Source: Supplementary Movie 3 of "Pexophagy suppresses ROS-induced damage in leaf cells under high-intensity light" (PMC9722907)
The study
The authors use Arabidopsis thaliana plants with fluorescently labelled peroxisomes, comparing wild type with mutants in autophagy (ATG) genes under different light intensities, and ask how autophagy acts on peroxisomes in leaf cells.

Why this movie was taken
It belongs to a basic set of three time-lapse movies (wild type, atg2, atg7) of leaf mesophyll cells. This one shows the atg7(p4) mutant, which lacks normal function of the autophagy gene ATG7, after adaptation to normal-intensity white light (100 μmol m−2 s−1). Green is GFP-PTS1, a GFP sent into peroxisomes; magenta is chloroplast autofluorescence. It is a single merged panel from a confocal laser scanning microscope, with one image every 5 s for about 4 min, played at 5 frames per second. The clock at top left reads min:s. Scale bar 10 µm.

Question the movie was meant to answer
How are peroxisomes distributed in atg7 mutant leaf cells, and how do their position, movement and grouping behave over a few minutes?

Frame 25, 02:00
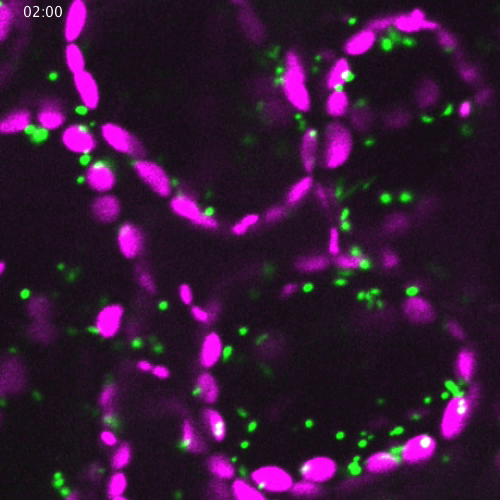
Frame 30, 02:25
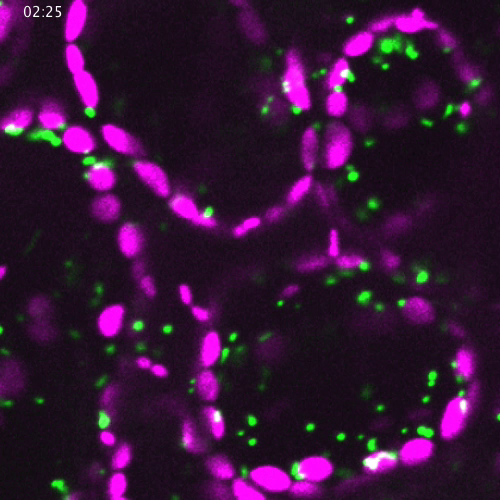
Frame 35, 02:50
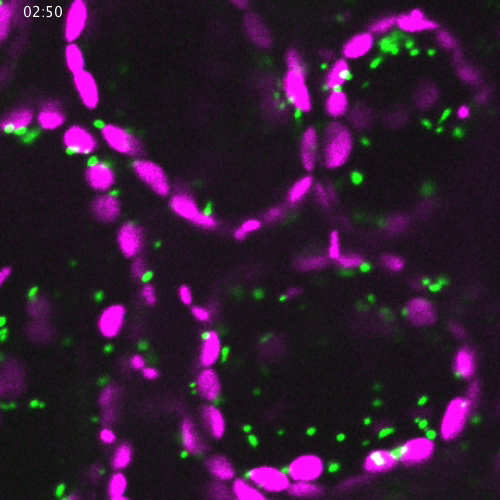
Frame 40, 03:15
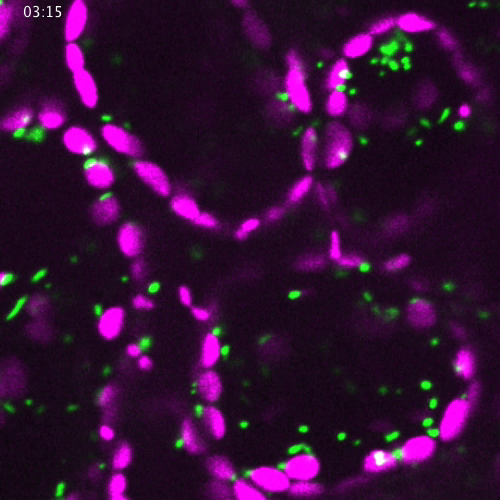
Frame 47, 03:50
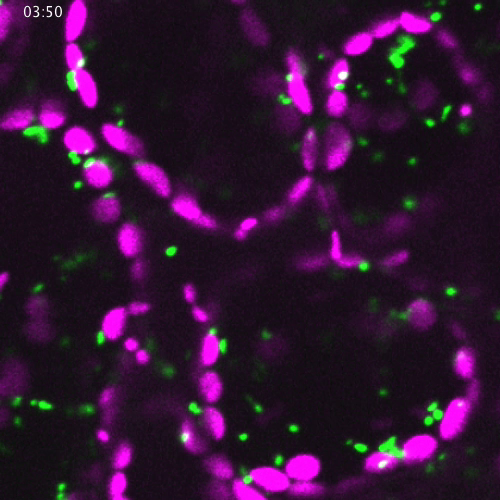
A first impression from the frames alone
A small plastid-like body travels to a large chloroplast that had already grown a pointed corner, and the two look continuous at the end. Seen: the small body starts several micrometres above the lone chloroplast, lengthens and turns around 01:55-02:25, turns back by 03:15, then approaches. At 03:50 it touches the chloroplast's upper corner, and at 04:05 the two form one beaked outline. Its total shift is roughly 4-5 µm. From about 02:00 the chloroplast's upper corner is already drawn to a point on the side where the body later arrives, over 1.5 min before apparent contact. Two peroxisomes pass close to the body (01:45-01:55 and 02:45-03:15), around the times it reorients. Inference: an unseen stromal or membrane bridge, or shared actin, may pull the two together. The body could be a small plastid, a chloroplast lobe or a chlorophyll-containing protrusion. Overlap of separate plastids at different depths could look the same. The notes recorded movement of small bodies, not this deformation and joining.

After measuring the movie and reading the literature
Small chloroplast drifts up to a larger one
In one mutant leaf cell a small chlorophyll-containing body drifts 4-5 micrometres until it touches or overlaps a larger chloroplast; whether the two are joined cannot be told from this movie, and one similar meeting in wild type looked merged and then came apart.

What cannot be decided comes first. Only chlorophyll is imaged, in a single section, and the pair is merged for only the last five frames. Whether the two bodies are joined or merely touching needs a stroma or envelope marker, z-stacks and FRAP.

The meeting itself is real: one event in one cell region. A body about 2.4 µm long closes a gap of 4.8 µm to a larger, lone chloroplast between frames 12 and 46, moving 4-5 µm in all against stage drift under 1 pixel. It turns around frames 24-32 and back. Two peroxisomes pass at about those times, which is coincidence of timing and no more.

The claim that the chloroplast grew a point beforehand does not hold. Its upper-right reach shows no growth over frames 1-49; the chloroplast tilts by about 10 degrees and dims or shrinks in section.

The final beak is present, but it does not require union. Two rigid bodies cut from frame 42 and simply added reproduce it, as do templates from frames 40 and 43. That test is weak, however: a synthetic 60-grey bridge placed in frame 50 barely altered the mean residual. It shows that two separate bodies are sufficient, not that a bridge is absent. Other measurements also lean the other way: fit error rises with time, frame 47 has a fuller valley than predicted, and in frames 27-37 the gap is 5-15 grey brighter than mirrored tails predict. A diffuse dim column already there at frames 12-16 probably explains the last, since the darkest part of the gap stays near background.

The wild-type movie gives one comparable event. A small plastid travels about 5.8 µm, merges in outline at frame 40, is apart at 41-44, merges at 45-48 and is apart again at 49-50. Merged outlines therefore can be contact or overlap, and the event does not need loss of ATG7. A scan found one such long approach in atg7, one in wild type and none in atg2: too few for comparison.

Most likely, about 80%, these are two plastids meeting through ordinary organelle motion; the motor is inferred. A hidden tether or an out-of-plane lobe remain possible. The nearest paper opened reports small chloroplasts roaming further than large ones, which rotate in place; a review says normal independent plastids have not been seen to fuse. The source figures opened, including Fig. 1, Fig. 4 and Supplementary Figs 1, 5, 21 and 25, do not mention it. Little is left as new.

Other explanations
Shares are exclusive and sum with the best reading to 100%.
1. Two plastids linked by a real unseen tether (stromule, ER contact or envelope) that draws them together: about 8%. For: steady approach, tilt toward the body, small excess light in the gap at frames 27-37. Against: that light sits beside a diffuse column present before; stroma is unmarked. Test not possible here.
2. The body is a lobe of the same chloroplast joined out of plane: about 9%. For: a single slice can hide a neck, and the end shape is continuous. Against: 4.8 µm distance and independent turning.
3. True fusion: about 1%. Against: a review opened states that no one has seen two normal independent plastids fuse outside artificial or senescent/diseased cases.
4. Compression, drift or threshold artefact: about 2%. Against: drift under 1 px, gradual approach over 30 frames.
Separate from these: growth of a corner toward the body, about 5%, against by the flat reach.

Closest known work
PMC10726010 (passages opened), nearest: small Arabidopsis epidermal chloroplasts move further and faster than large ones, asynchronously, with ER contact sites; large ones oscillate and rotate. Same: small mobile plastid, slow tilting large one. Differs: markers for ER, envelope and stroma; epidermis; not atg7. Left as new: only one anecdotal meeting, cell type of the small body unknown.
PMC4719081 (passages opened): review; fusion of normal independent plastids not observed, exchange between plastids disputed. Differs: photoconvertible stroma marker.
PMC5815851 (passages opened): chloroplasts move in the direction of stromules in N. benthamiana. Differs: stromules labelled, movement toward nuclei.
PMC8137707 (abstract in search only): motile small epidermal chloroplasts.

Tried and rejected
Corner growth before contact: not found. Pre-contact bridge: a first mirror test looked clean, a stricter one gave 5-15 grey excess at frames 27-37 and deficits at 38-45, attributed to a diffuse column. Two-body sum as proof of separateness: rejected as too insensitive at contact. One strand pulling the lower doublet and the body together: both move toward the chloroplast but their steps are uncorrelated (r 0.04, n 15). Genotype difference from event counts: rejected, 1, 1 and 0 events in one field each.

